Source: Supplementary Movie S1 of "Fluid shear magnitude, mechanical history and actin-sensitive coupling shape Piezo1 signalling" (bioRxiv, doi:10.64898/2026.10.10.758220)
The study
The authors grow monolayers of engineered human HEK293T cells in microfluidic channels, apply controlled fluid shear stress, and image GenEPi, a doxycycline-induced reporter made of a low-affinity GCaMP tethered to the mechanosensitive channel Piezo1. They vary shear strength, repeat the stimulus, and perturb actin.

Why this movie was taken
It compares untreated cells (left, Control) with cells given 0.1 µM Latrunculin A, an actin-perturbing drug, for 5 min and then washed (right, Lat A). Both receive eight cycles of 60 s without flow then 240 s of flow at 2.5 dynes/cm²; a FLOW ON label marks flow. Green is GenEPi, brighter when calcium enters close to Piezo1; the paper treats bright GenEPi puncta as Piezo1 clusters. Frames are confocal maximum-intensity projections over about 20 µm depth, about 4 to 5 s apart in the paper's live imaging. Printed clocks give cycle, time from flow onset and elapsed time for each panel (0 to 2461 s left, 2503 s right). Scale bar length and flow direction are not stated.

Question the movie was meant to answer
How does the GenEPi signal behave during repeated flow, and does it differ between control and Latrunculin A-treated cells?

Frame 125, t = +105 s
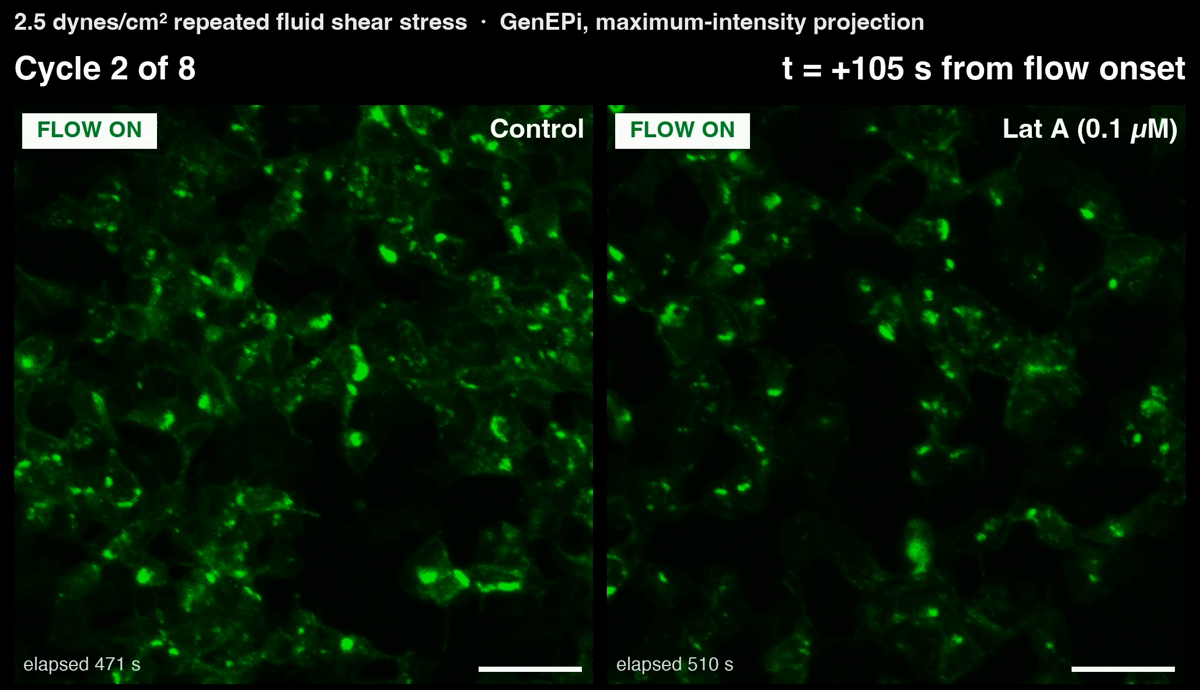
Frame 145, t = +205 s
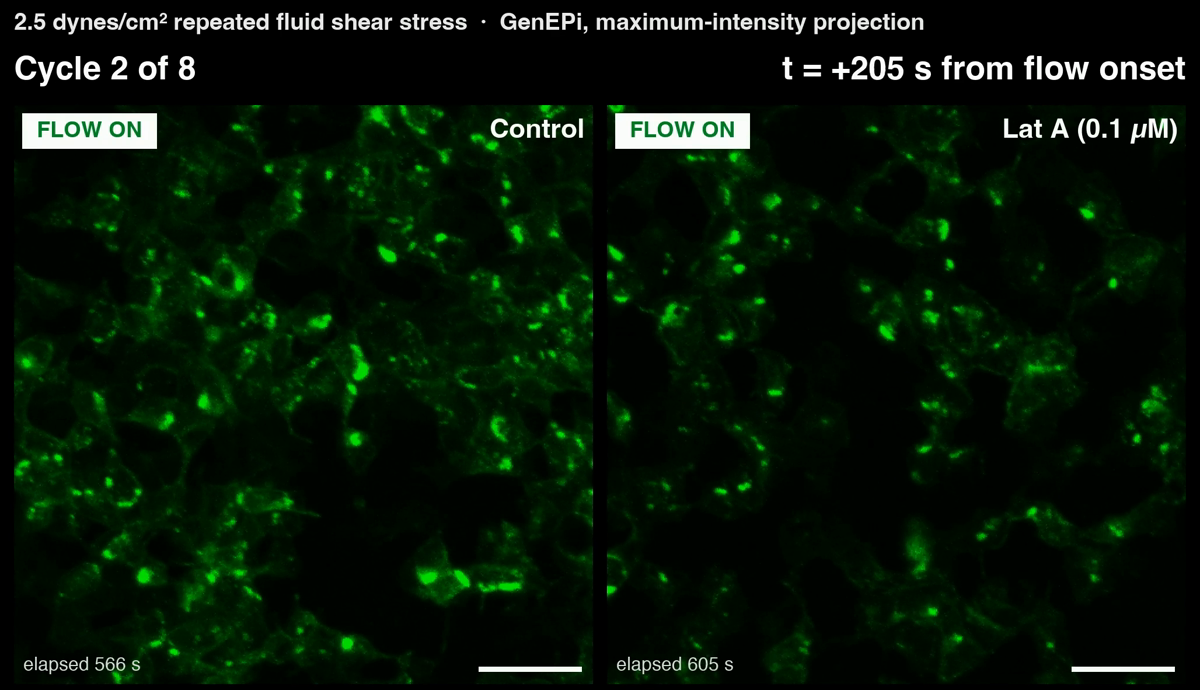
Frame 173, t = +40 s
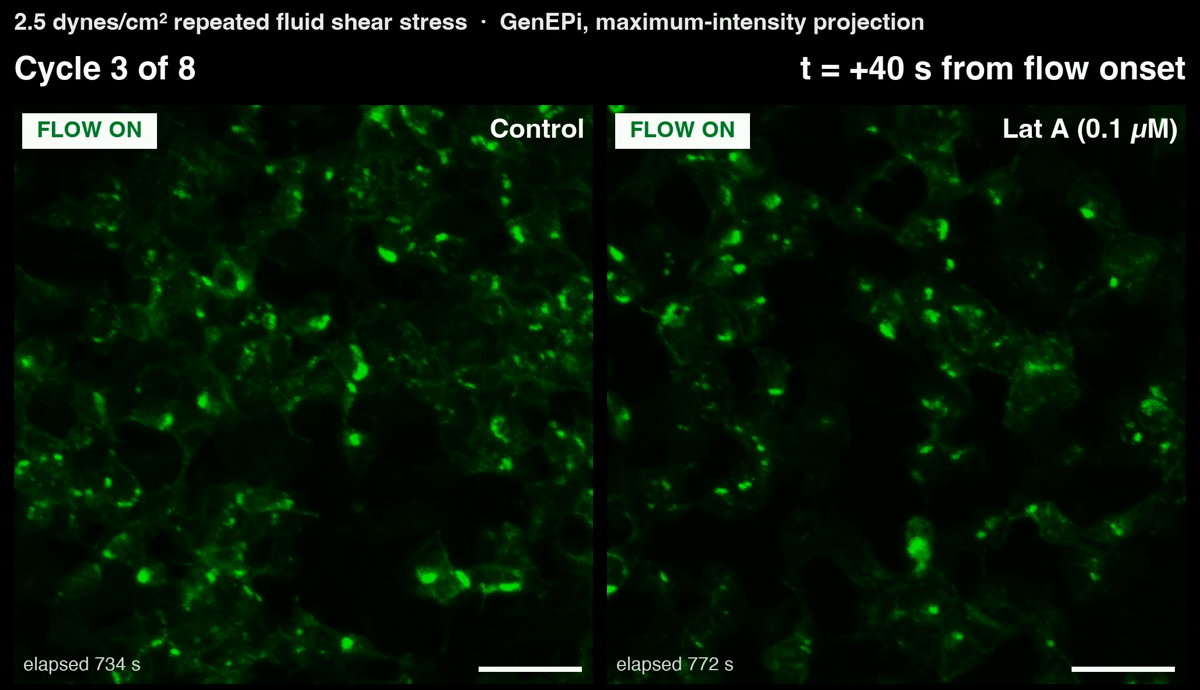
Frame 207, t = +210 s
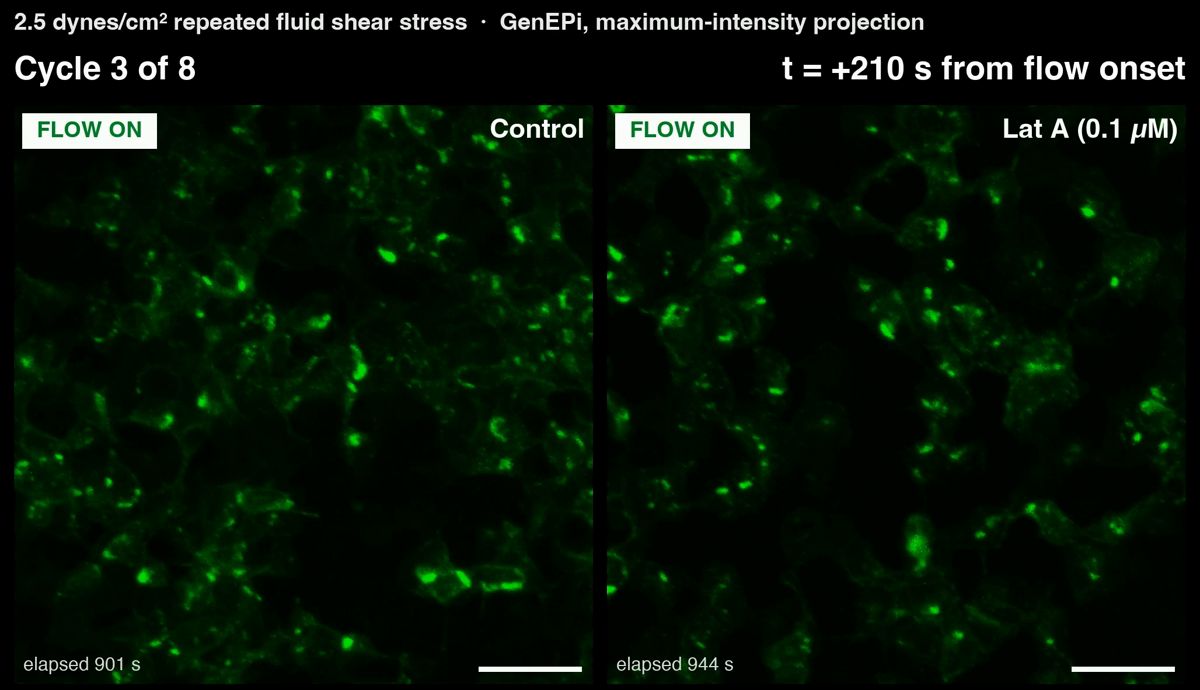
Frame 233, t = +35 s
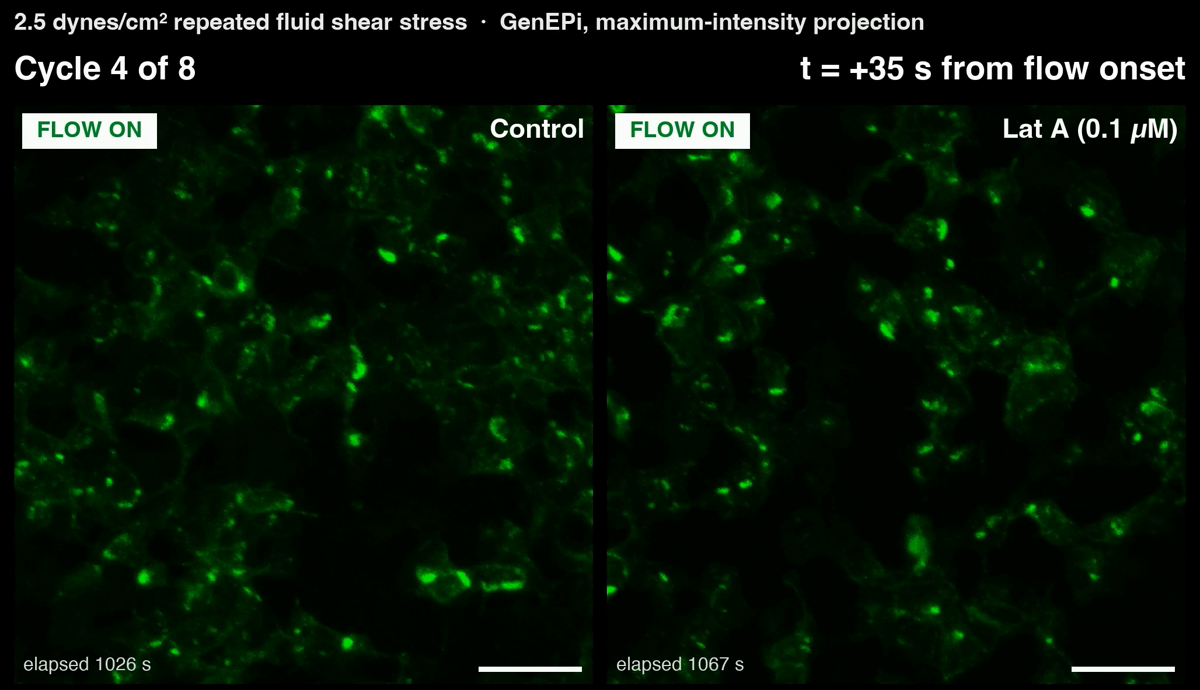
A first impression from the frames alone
The shear response is lost during sustained force, between late cycle 2 and mid cycle 3, and one-minute rests do not restore it. Seen: control GenEPi reaches about 1.6 times its pre-flow level in cycle 1 and a lower plateau in cycle 2. It starts falling in the last 35 s of cycle 2, rises by only about a tenth in cycle 3, then decays mostly between 40 and 125 s of flow. From cycle 4, each onset adds 1% or less. Known: ordinary Piezo1 inactivation develops in tens of milliseconds and usually recovers within seconds. Inference: a slower, use- or time-dependent process ends the response. Candidates are long-lived desensitization, cortical shielding, stronger calcium extrusion or loss of surface channels. The loss looks more like a delayed switch between two states than an equal step down per cycle. It may depend on total time under load (roughly 8 to 10 min) rather than on the number of onsets.

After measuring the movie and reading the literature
Shear response fades during flow, across the field
In one control field, the Piezo1 calcium reporter largely stops responding to fluid flow during the third flow period, fading in 110 of 111 measured image regions while flow is labelled on, and rests of 60 to 90 seconds do not bring the response back; why it fades is untested.

What cannot be tested comes first. There is one movie with one control field, and no no-flow control, continuous flow, agonist rescue, reference dye or flow record for it. Cause is therefore open.

What is seen is clear. Cells that sense flow through Piezo1 should respond each time flow returns, because ordinary inactivation recovers in seconds. Here the signal rises 1.55-fold in cycle 1, reaches a lower plateau in cycle 2, then falls away. As a fraction of the cycle-1 rise it is 0.73 late in cycle 2, 0.51 early in cycle 3 and 0.11 at its end. Steps of more than 0.1 occur in 99% of tiles at cycle 3 and in at most 1% from cycle 4.

About 0.52 of the rise is lost inside flow and about 0.37 across the rests, so the title 'lost during sustained force' is mostly but not wholly right. The cycle-3 loss is measurable in 110 of 111 tiles and 292 of 293 puncta, with half-loss at 72 s and no gradient. Its relative spread resembles flow-off decays, but its absolute spread is wider, and some puncta keep nearly half their rise. The late time constant, 86 s, is near the flow-off values of 94 and 72 s; that entry had largely ended is an inference.

Weakened flow is the serious alternative. The image still shifts at all 8 onsets and the shift holds through cycle 3, but it averages 0.23 px in cycles 4-8 against 0.305 in 2-3 and is not calibrated to shear. Focus is a lesser concern: sharpness and pattern hold, yet Lat A cells also dim in flow without an onset response, and 30 s is missing before cycle 3, making that rest about 90 s.

A delayed switch is unresolved: a logistic beats an exponential over all of cycle 3 but not from about 35 s. The 8-10 min figure does not generalise, since fig. 4B still responds in cycle 4 and fig. S5B declines over about 2,000 s.

The paper already reports the attenuation and its survival over rests, plots decline within flow, and proposes cumulative sustained signalling. It calls the loss not abrupt; this field is steeper between cycles 3 and 4, whereas fig. 4B agrees with the paper. The nearest other work has a 132 s decay after a brief pulse.

Verdict: real, and mainly the paper's own finding; only its in-flow timing in this field is added.

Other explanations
1. Shear fell in this run (partial stall, leak, bubble): about 13%. For: field-wide timing, decay near the flow-off rate, y shift about 25% smaller in cycles 4-8 than in 2-3. Against: the shift persists at every onset and is held through cycle 3. It may reflect chamber pressure and is not calibrated to shear, so reduced shear is not excluded.
2. Time since start (medium, temperature, diffusible factor) rather than load: about 15%. No imaged no-flow control. Field-wide timing would fit.
3. Focus or position: about 11%. For: Lat A falls in flow and jumps by about +10% at clock gaps; the control has a 30 s gap before cycle 3, so the drop from cycle 2 to 3 is partly exposed to refocusing. Against: no clock gap was found at the sampled points within the cycle-3 fall, sharpness is nearly unchanged, and pattern correlation with pre-flow is 0.922 to 0.915.
4. Bleaching as main cause: about 3%. The control loses about 6% over cycles 4-8, though the dimmest half falls to 0.78 and the 95-99th percentile band to 0.93 by the end, so it may contribute to the late baseline.
5. Reporter-state or reporter-surface loss is not separated from reduced entry and sits within the best explanation.

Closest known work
Nearest: the source preprint 10.64898/2026.10.10.758220 (opened): same cells, reporter, protocol; attenuation and its survival over rests are its result. Left as new here, from one field: how the loss divides between flow (about 0.52) and rests (about 0.37), its field-wide timing, and the persisting flow-locked shift.
PMC6155315 (passages opened), nearest other: HEK cells overexpressing PIEZO1, Fluo-4 decay tau 132 s after a 10 ms shear pulse, called adaptation or inactivation. Similar timescale; brief pulse, cytosolic dye, no repeats in the passages read.
PMC10356793 (passages opened): GenEPi in HEK293T; shear 1-30 dyne/cm2 for 10-120 s made no significant difference, kinetics preserved with repetitive stimulation. Shorter stimuli.
PMC7948745 (passages opened): Piezo1-only HEK293T gives a transient calcium rise to 1 min shear; the sustained phase needs TRPV4. No repeated cycles in the passages read.
PMC6128688, PMC7539531 (abstracts only): Piezo1 inactivation by electrophysiology.

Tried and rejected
- Bleaching as the main cause: late slope too shallow.
- Lateral drift as the main cause: control shift under about 0.5 px after cycle-1 onset; traces were re-measured on registered frames.
- Loss confined to puncta or outlines: all five brightness bands fall.
- A travelling wave: no row or column trend at 5 s sampling.
- Flow ending early in cycle 2: y shift stays at its flow level to frame 152 while the signal falls from about frame 143. A smaller late dip also occurs at the end of cycle 1 (27.0 to 26.6 by frame 90), so the cycle-2 dip is not unique.
- Narrowed on recheck: 'every tile' became 110 of 111; 'as tight as flow-off' became relative spread only; 'not a switch' became unresolved.
- First flow-label detector failed, replaced in a check. First half-loss measure was dominated by flow-off, replaced in checks.
- Constant shear x time across conditions: only eyeballed, not claimed.

